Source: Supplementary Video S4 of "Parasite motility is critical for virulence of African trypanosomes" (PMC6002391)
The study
The authors replace LC1, a dynein subunit of the flagellum, with altered versions in bloodstream-form T. brucei, and compare how these and wild-type parasites move and how they behave in infected mice.

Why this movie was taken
Most motility work uses cultured cells, so the authors looked at parasites in undiluted whole blood taken from infected, immunocompetent BALB/c mice 2-3 days after injection. This movie shows wild-type parasites expressing mCherry (bright on black); the densely packed red blood cells around them are not labelled. Heparinized blood was kept at 37 °C for 5 min, loaded into a pre-warmed chamber and filmed within 15 min of collection by fluorescence microscopy (20x objective, 30 frames/s). Single panel, after a title card. A clock is printed at top left and reads 00:00:10 at the end (taken as 10 s). A white circle is drawn on the image; its meaning is not stated in the text available. No scale bar is visible.

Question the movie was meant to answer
How do individual wild-type parasites move in whole blood from an infected host?

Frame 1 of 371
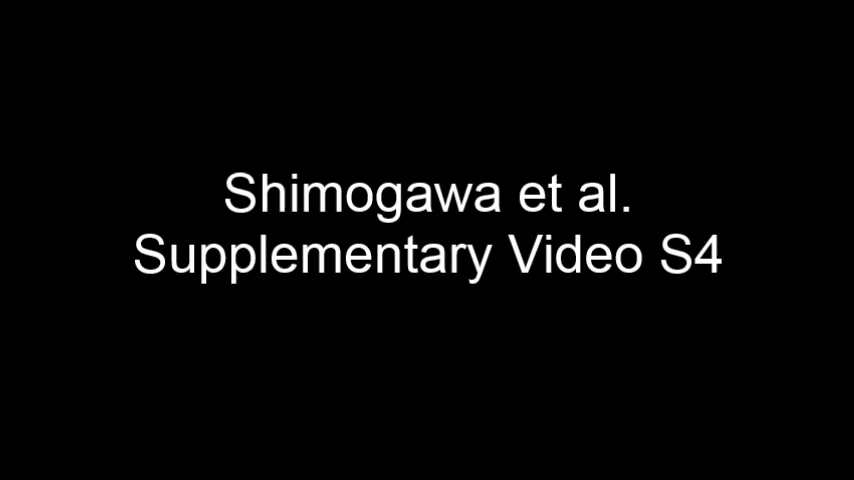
Trypanosoma brucei lives extracellularly in mammalian blood and swims with a single flagellum attached along most of its slender body, so each flagellar wave also bends and twists the cell. Work on this species shows that axonemal dyneins slide the microtubule doublets against one another. Waves usually start at the flagellar tip and run toward the base, pulling the parasite forward tip-first, while waves running the other way can reorient it or drive it backward. LC1, the subunit altered elsewhere in this study, belongs to the outer-arm dynein and helps sustain the normal tip-to-base beat.

Whole blood matters because packed red cells act both as obstacles and as surfaces to push against, unlike thin culture medium. Here wild-type parasites provide the reference: do they travel persistently through the crowd, tumble, reverse, or writhe in place? mCherry should report the parasite body, with the beat inferred from its bending, while the unlabelled red cells must be inferred from how parasites are deflected or held up. With the blood removed from the circulation, persistent, independently directed travel would point to self-propulsion, though residual chamber flow must be excluded.

This opening frame is only the title card, so the parasites' state cannot yet be judged.

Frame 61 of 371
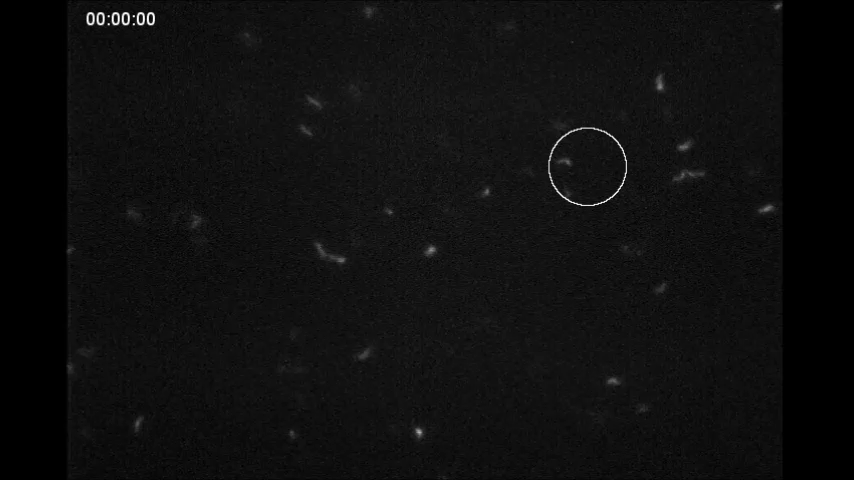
The parasites are dispersed through the blood as separate cells rather than clumped, and mCherry shows their bodies held in different shapes at the start of the recording. Some are short and nearly straight, one is bent into a wide angle, and another elongated signal beside the circled area is wavy. Such curvature is what a beating, laterally attached flagellum would impose on the springy microtubule corset beneath the cell membrane, although a single moment cannot separate an active bend from a resting curve. The longest signals could also be two overlapping or dividing cells.

Compact bright spots are probably parasites seen end-on or tightly flexed, and the faint ones probably lie deeper among the red cells. The bodies point in many directions, so no strong flow appears to be aligning them, but slow drift remains possible. A bent parasite lies inside the circle, near its edge; whether it swims or writhes in place cannot be told yet.

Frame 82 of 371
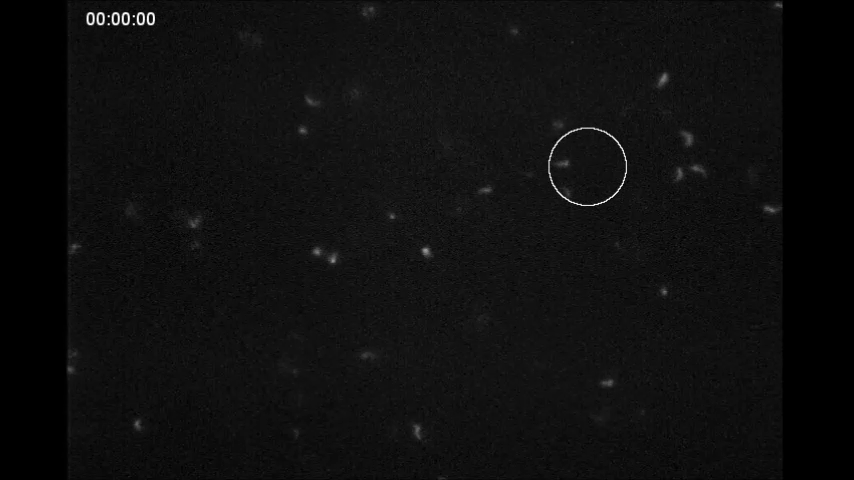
The parasites are actively flexing but hardly travelling. Over about 0.7 s their bodies bend, straighten and turn, while most stay within roughly a body length of where they began. The parasite at the far edge beyond the circle goes from arched to nearly straight to slightly bent the opposite way, and the one above the elongated pair swings from oblique to upright to the opposite tilt. Neighbours change independently, which argues for their own flagellar beating rather than flow, since flow would carry them together. Dynein-driven doublet sliding probably powers these bends, but individual waves, and so their direction, are not resolved.

The wavy signal beside the circle separates into a compact body and a curved one, favouring two adjacent cells, although a dividing pair remains possible. The wide-angle signal shortens and ends as two spots, so it may also be two cells, or one flexing out of focus.

The circled parasite flattens its bend with little displacement. Red cells may be hindering progress, but this interval is too short to exclude slow swimming.

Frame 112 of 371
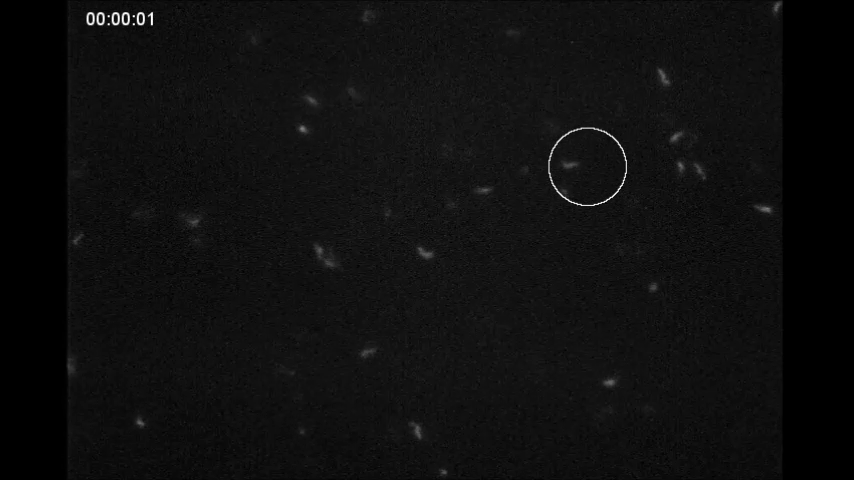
Wild-type parasites now begin to separate by behaviour: some creep forward while others writhe on the spot. Over about 1 s the circled cell keeps flexing, tilting obliquely and then levelling again, and moves inward from the circle's edge by a little under half a body length. That is slow but directed progress.

Below and beyond the circle, a compact parasite lengthens, bends and shortens again while drifting the opposite way by about two-thirds of a body length, and the arched cell above the adjacent pair shifts toward the circle by slightly more. The pair itself hardly moves, and its two members now stand apart with a clear gap, so they are two bodies here. These differing paths argue further against bulk flow. The uppermost cell rotates through several orientations with almost no net travel, which suggests beating that reorients without propelling it, or a cell hemmed in by unseen red cells.

The wide-angle signal lengthens into a nearly continuous line, then looks double again, so two touching cells, a dividing parasite and a single flexing one all remain possible.

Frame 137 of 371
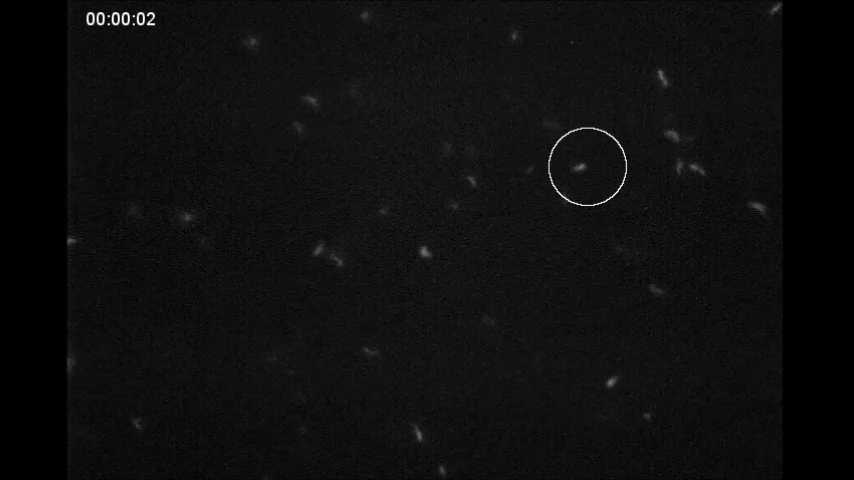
The circled parasite keeps its inward course while its beat continually reshapes it, so its slow travel now persists over two successive intervals. In about 0.8 s it passes from level to compact, then curved, then tilted, and gains roughly two-thirds of a body length, faster than before. A neighbour on the side away from the crowded far edge moves the opposite way by about a body length, bending and changing tilt as it goes. Flagellar thrust probably drives both, but which end leads is unresolved.

Bending alone does not ensure progress. The bent parasite below these two straightens, then shortens to a compact shape without leaving its spot, probably tipping through the focal plane. Unseen red cells may block it, or its waves may produce little net thrust.

The wide-angle signal opens into two bodies with a clear gap, favouring two touching cells over a single flexing one, although a dividing pair joined out of focus remains possible. Faint cells appear in places, consistent with parasites also moving in depth.

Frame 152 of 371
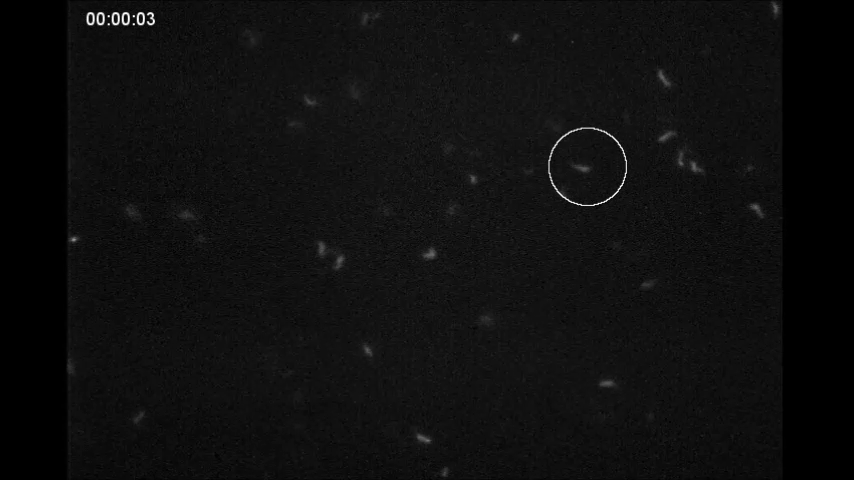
The parasites keep beating but mostly turn thrust into reorientation: over 0.5 s most bodies change shape completely while few travel. The circled cell's inward course nearly stalls. It shortens and brightens, then lengthens with the opposite tilt, gaining only a small fraction of a body length, probably because it swings toward and away from end-on view. The neighbour that had moved the other way also halts, so directed runs here are intermittent, perhaps interrupted by red cells.

The bent parasite below them curls into a U as its raised end shifts from one side to the other; the cell above the adjacent pair swaps tilt through an arch. A bend travelling along the body could do this, but so could whole-cell rotation, and 30 frames/s may miss faster waves.

The faint parasite below and beyond the circle still advances about half a body length, opposite to the circled cell's course, consistent with self-propulsion.

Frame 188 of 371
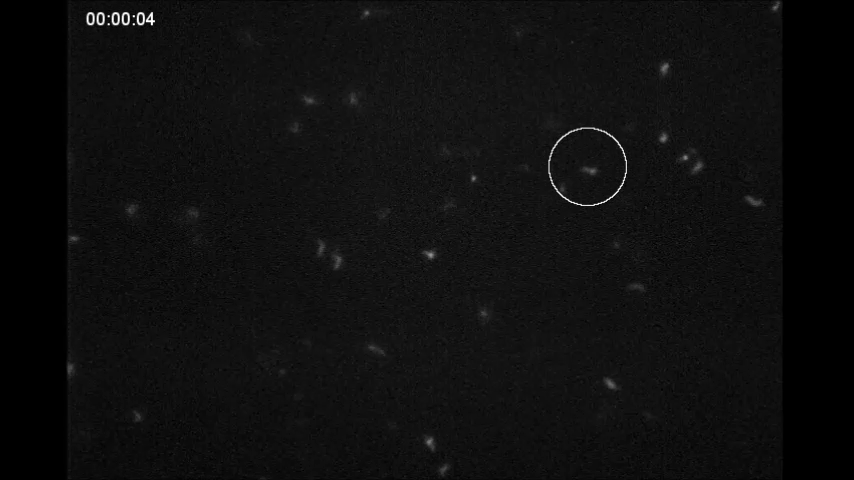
The parasites mix slow swimming with beating in place, and the circled cell resumes its course. Over 1.2 s it gains about half a body length, mostly in the first half, then chiefly flexes. The faint cell below still travels the opposite way, by about two-thirds of a body length. Such stop-and-go fits T. brucei in fresh mouse blood in other work, where many cells alternate runs with spells of turning in one place (PMC4752354). What sets the pauses here is not visible. Red cells need not be the brake: obstacles spaced like blood cells made T. brucei swim faster and straighter, and only tighter spacing made cells back up (PMC3499580).

The uppermost cell beyond the circle straightens, holds a crescent for about 0.6 s, then folds compactly while shifting half a body length, so it travels as well as turns. The far-edge cell moves similarly, but the cell between them stays put, which argues against a shared current.

That stationary cell contracts to a bright point, as expected if its whole mCherry-filled length tips toward end-on view, so these parasites also turn in depth. The wide-angle signal alternately touches and separates, still favouring two cells.

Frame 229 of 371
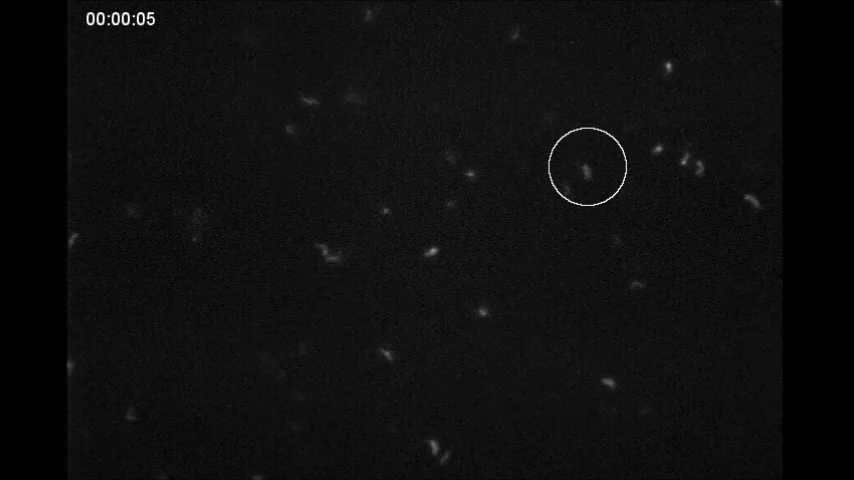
The parasites keep beating, but the short runs pass from cell to cell. Over about 1.4 s the circled cell's inward course stops: its body levels, turns oblique, shortens to a bright compact pose as it probably tips toward end-on, then stands upright, and it slips back about a quarter of a body length meanwhile. The beat now reorients the cell instead of carrying it. The faint cell that had travelled the opposite way first slips back, then recovers, for no net gain. Meanwhile the cell above the adjacent pair, which had stayed put, tilts out of its compact pose, lengthens and moves toward the pair's level by most of a body length, mainly in the second half. It was therefore paused, not permanently trapped. Such stop-and-go swimming could reflect cells turning until they can move on between unseen red cells, or changes in the beat itself.

The uppermost cell again passes from compact to crescent to compact with little travel, suggesting repeated rolling or bending. Parasites in the wide-angle signal touch through most of the interval, so a dividing pair is harder to dismiss. Elsewhere, cells sharpen or fade as they tip or move through focus.

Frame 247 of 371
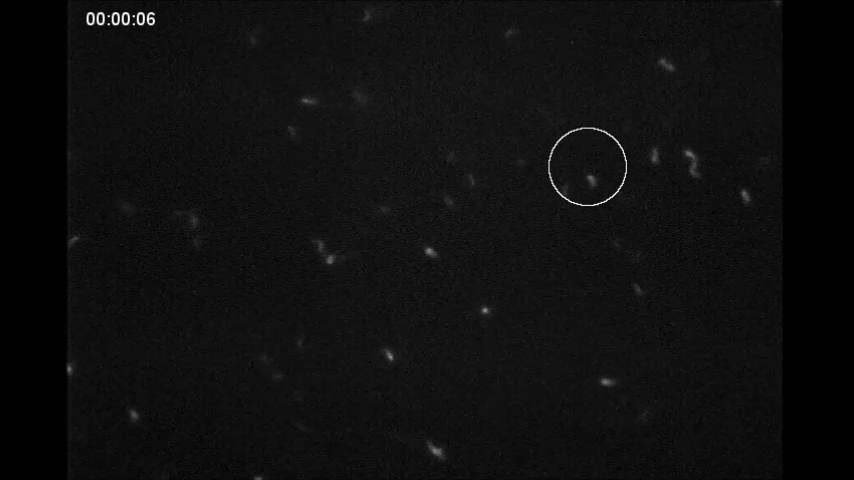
The circled parasite starts moving again but on a new course: over 0.6 s it advances about two-thirds of a body length toward the circle's lower rim. Its body had turned upright just before, and it now bends through hooked and oblique poses as it goes, so the pause ended in a change of heading. A red cell could have deflected it, but in other work T. brucei also changes course through tumbling episodes of reversed beating (PMC9536576). The far-edge cell curls into a crescent, then straightens while shifting inward, so shape change again accompanies modest travel.

Elsewhere, beating mainly turns the cell. A bright parasite near mid-field contracts to a point and emerges with the opposite tilt, as expected if it swings through end-on view. In other work the flagellum beats at about 18 Hz while the whole cell rotates at about 3 Hz (PMC3499580), so these slower changes probably include whole-body rotation.

Near the lower edge, two parasites that are separate at the start close the gap between them, meet end to end in a continuous bend, and overlap into one compact signal. Independent cells can therefore come together and look like one long or dividing parasite. Beside the circle, two parasites align into a continuous wave, from contact or overlap in depth.

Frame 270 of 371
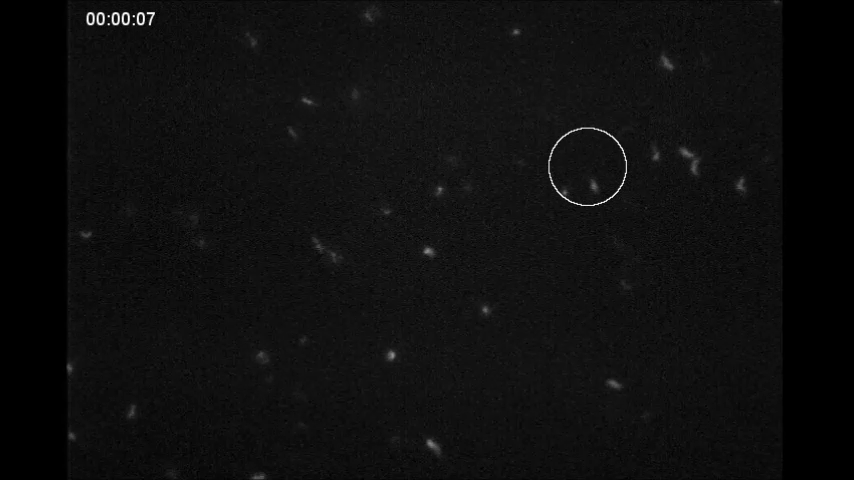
The circled parasite holds its new course toward the circle's lower rim, but slowly: over about 0.8 s it gains a little under half a body length, while its body passes from hooked through nearly upright to oblique and back. Its flagellum therefore keeps reshaping and turning it more than it moves it, and nothing visible shows whether the beat or its surroundings limit each push.

A faint parasite below the circle flexes through a level pose and travels most of a body length sideways, and the far-edge cell alternately bends and straightens while shifting about three-quarters of a body length on yet another heading. Several bright mid-field cells stay put while changing shape, so the mixture of running and writhing persists without a shared current. The neighbour that had earlier moved opposite to the circled cell fades almost to nothing, as expected if it swims out of the focal plane, so some travel here is hidden from view.

The elongated pair briefly resolves into a bright point and a separate oblique body before realigning. One member probably swings end-on independently, so the continuous wave is two bodies in contact or overlap; whether they met by chance or are completing division is open.

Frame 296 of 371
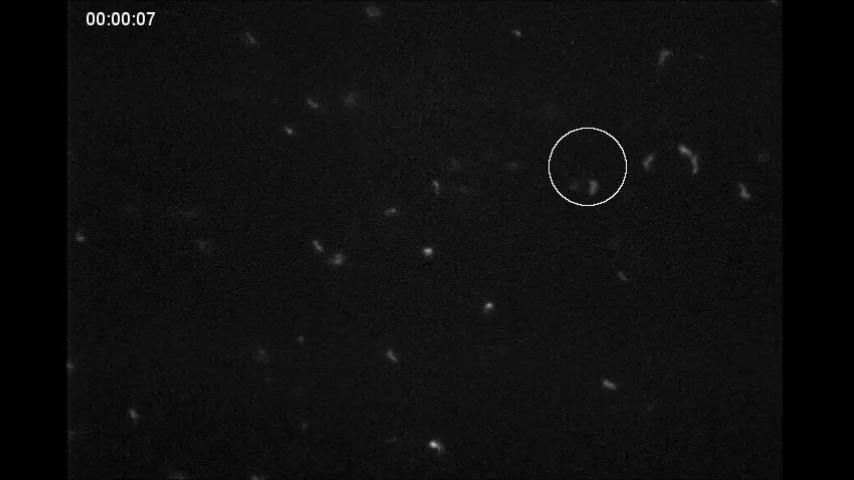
The circled parasite's run has stalled: over about 0.9 s it flexes through hooks of changing curvature but ends almost where it began, so its beat produces little net thrust or something unseen is holding it. A second parasite inside the rim behaves differently. It stays a compact spot at first, then stretches out and creeps more than half a body length toward its stalled neighbour while fading, probably because it also moves in depth. The cell just outside the circle turns from upright through oblique and shifts over half a body length toward it.

Farther out, the two partners of the elongated signal bend into an arch, show a narrow gap, then line up again without drifting apart. Late-dividing trypanosomes can stay joined at their posterior ends with their flagella pointing in opposite directions (PMC1579245), so division remains as plausible as chance contact.

A compact mid-field cell lengthens into a slanted body and one near the lower edge shortens to a bright point, consistent with independent tipping in depth.

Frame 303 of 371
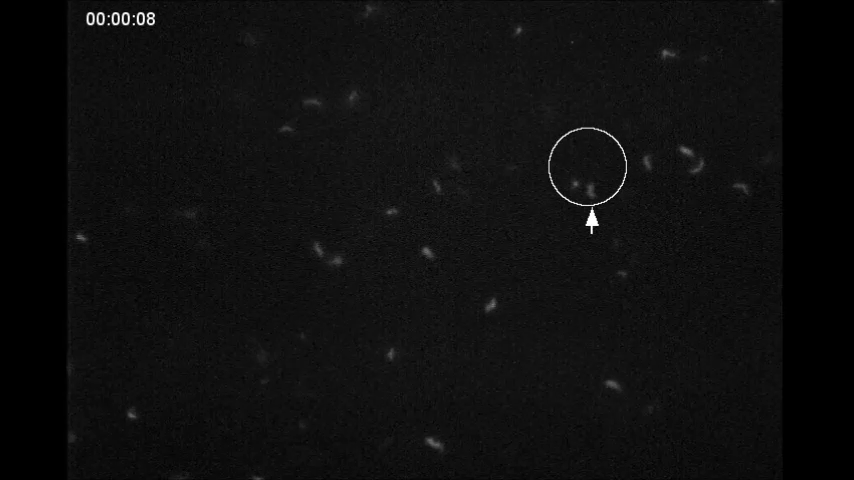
The parasites reshape within about a quarter of a second while mostly hardly advancing, so the beat is clearly active even in cells that go nowhere. The circled parasite straightens and tips slightly to the opposite side, and in the last tenth of a second slips toward the lower rim, about a quarter of a body length in all, which may be the end of its stall. The arrow that now appears points at it, so it is probably the cell the authors want followed. The other parasite inside the circle contracts from a faint smear to a brighter compact spot, as expected if it turns end-on and nearer the focal plane.

In the elongated signal, the outer partner curls into a crescent while the inner one stays nearly straight and a narrow gap opens. Two bodies are bending independently, but they could still be joined daughters.

The far-edge cell swings from steep toward level, while bright mid-field and lower-edge spots lengthen into slanted bodies nearly in place. These unsynchronised turns fit separate flagella; why so little of this motion becomes travel cannot be read from the bodies alone.

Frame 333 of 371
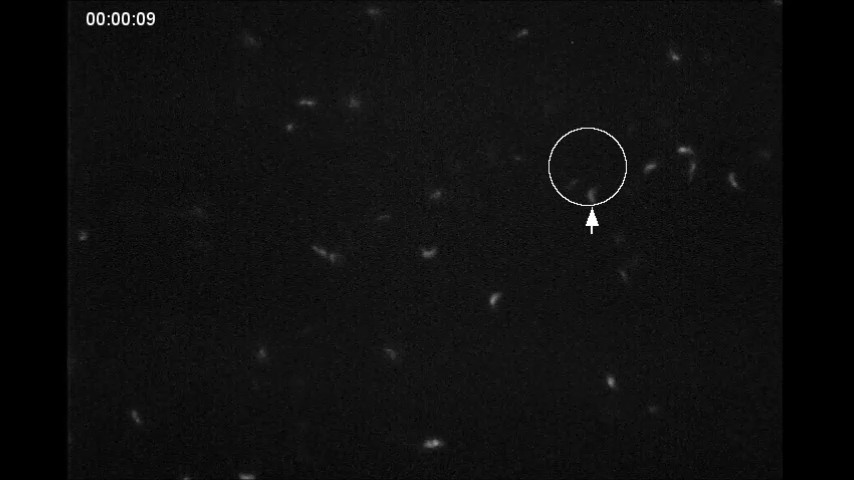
The circled parasite leaves its stall behind and slides on toward the rim, then halts there. Over about 1 s it gains roughly a third of a body length, all in the first half. In the second half it stays at the rim while its body kinks and swings through the opposite tilt before settling into an upright, shallow curve. The same cell thus passes from slow travel to turning in place within a second. An obstacle beyond the rim or a change in its beat would look the same.

The parasite just outside the circle turns from upright toward level with little travel, so its beat is turning it more than propelling it. The second circled cell fades, returns briefly as a bright spot, then dims to a faint streak, as expected if it rocks through the focal plane.

In the elongated signal, the outer partner uncurls from a crescent to nearly straight while a gap persists, which weakens the case for joined daughters, though an out-of-focus link remains possible.

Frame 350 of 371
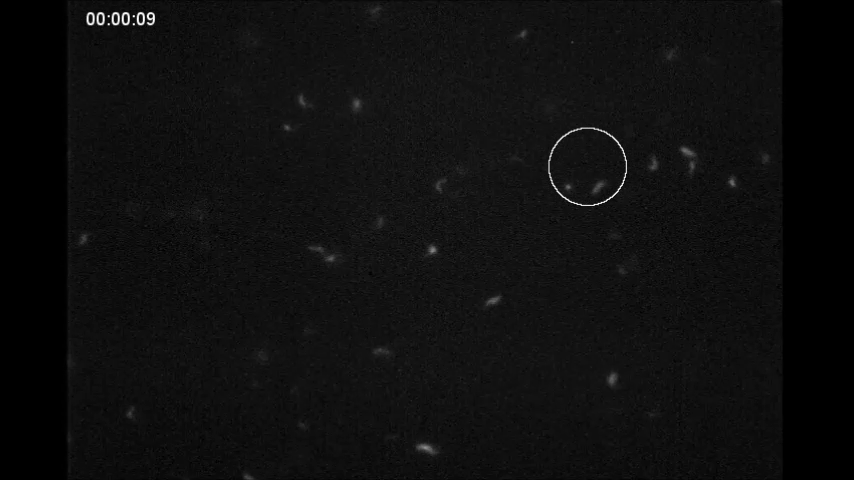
The circled parasite turns back from the rim: over about 0.6 s it swings from upright to oblique and moves about two-thirds of a body length inward and toward the cell outside the circle. It stays nearly full length throughout and its long axis tilts by only about 45 degrees, so an end-over-end flip is unlikely. The end that trailed on the way to the rim therefore appears to lead on the way out. Trypanosomes can do this by sending flagellar waves from base to tip, and in other work tightly spaced obstacles made T. brucei back up in this way (PMC3499580). A pivot around one end or elastic recoil off red cells could contribute, and no wave is resolved.

Its circled neighbour contracts from a faint streak to a compact spot and holds there, probably near end-on. A bright mid-field parasite goes from oblique to upright, then to nearly level within about 0.1 s, without leaving its spot. Such rapid turning with little travel suggests active beating, with its thrust going mainly into rotation. Directions still differ between cells, so a shared current remains unlikely.

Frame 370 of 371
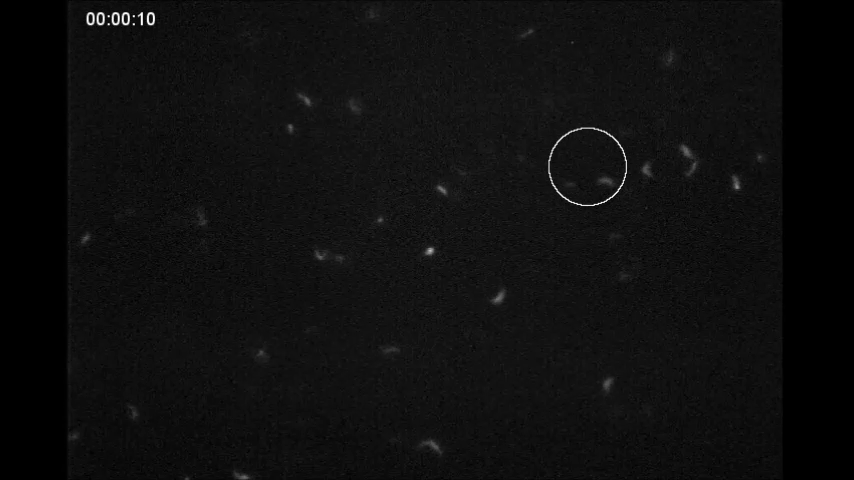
The circled parasite now makes a fast, directed run. In the first third of a second it continues on the heading it took off the rim, slides nearly a full body length along its own long axis toward the cell outside the circle, then slips back about a third of a length as it levels and arches. With the preceding interval, the run covers about 1.6 body lengths in 0.9 s, several times its usual pace, so this wild-type cell can swim well between pauses. A long run along the body axis fits flagellar propulsion better than a recoil, although the wave itself is not visible. Its outside neighbour curls into a crescent and creeps about half a body length toward it, while a mid-field cell rotates repeatedly with only slight drift.

After about ten seconds the followed cell lies some three body lengths from its start, still inside the circle. Wild-type parasites in whole blood therefore appear motile but uneven travellers here: constant bending and turning, with short, uncoordinated runs. Why the pauses occur cannot be told, since neither red cells nor individual waves are visible, and this movie alone cannot show what LC1 contributes.

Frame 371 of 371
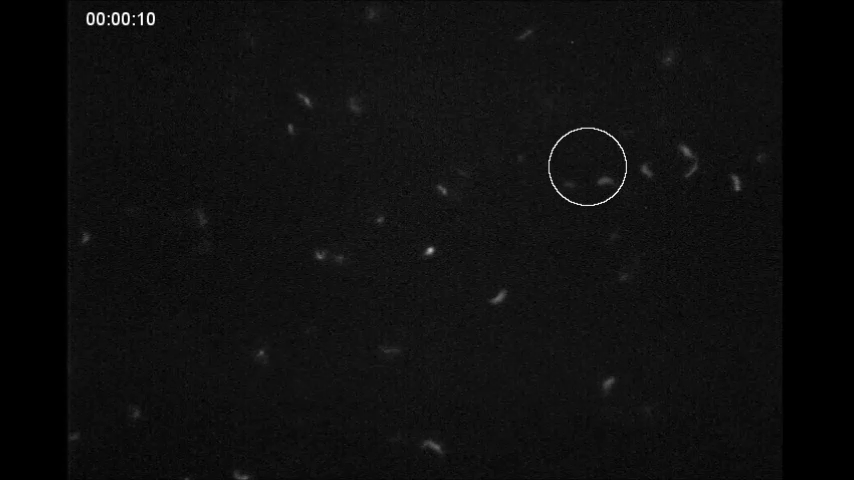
The parasites hold their positions across this last frame step, about 0.03 s, but a few change shape: the cell just outside the circle opens from a crescent into a nearly straight, oblique body without travelling, and the far-edge cell lengthens slightly. So fast a change probably reflects active flagellar bending or a quick roll that turns the curve out of view. At the roughly 18 beats per second measured in other work (PMC3499580), one step would span over half a beat, so 30 frames/s cannot reveal wave direction.

The circled parasite stays level and slightly arched, and its faint neighbour and most other cells barely change, so nothing new bears on which end led its last run. Beat rate and force are not measured here, and without the same cells in thin medium the effect of crowding by red cells remains untested.

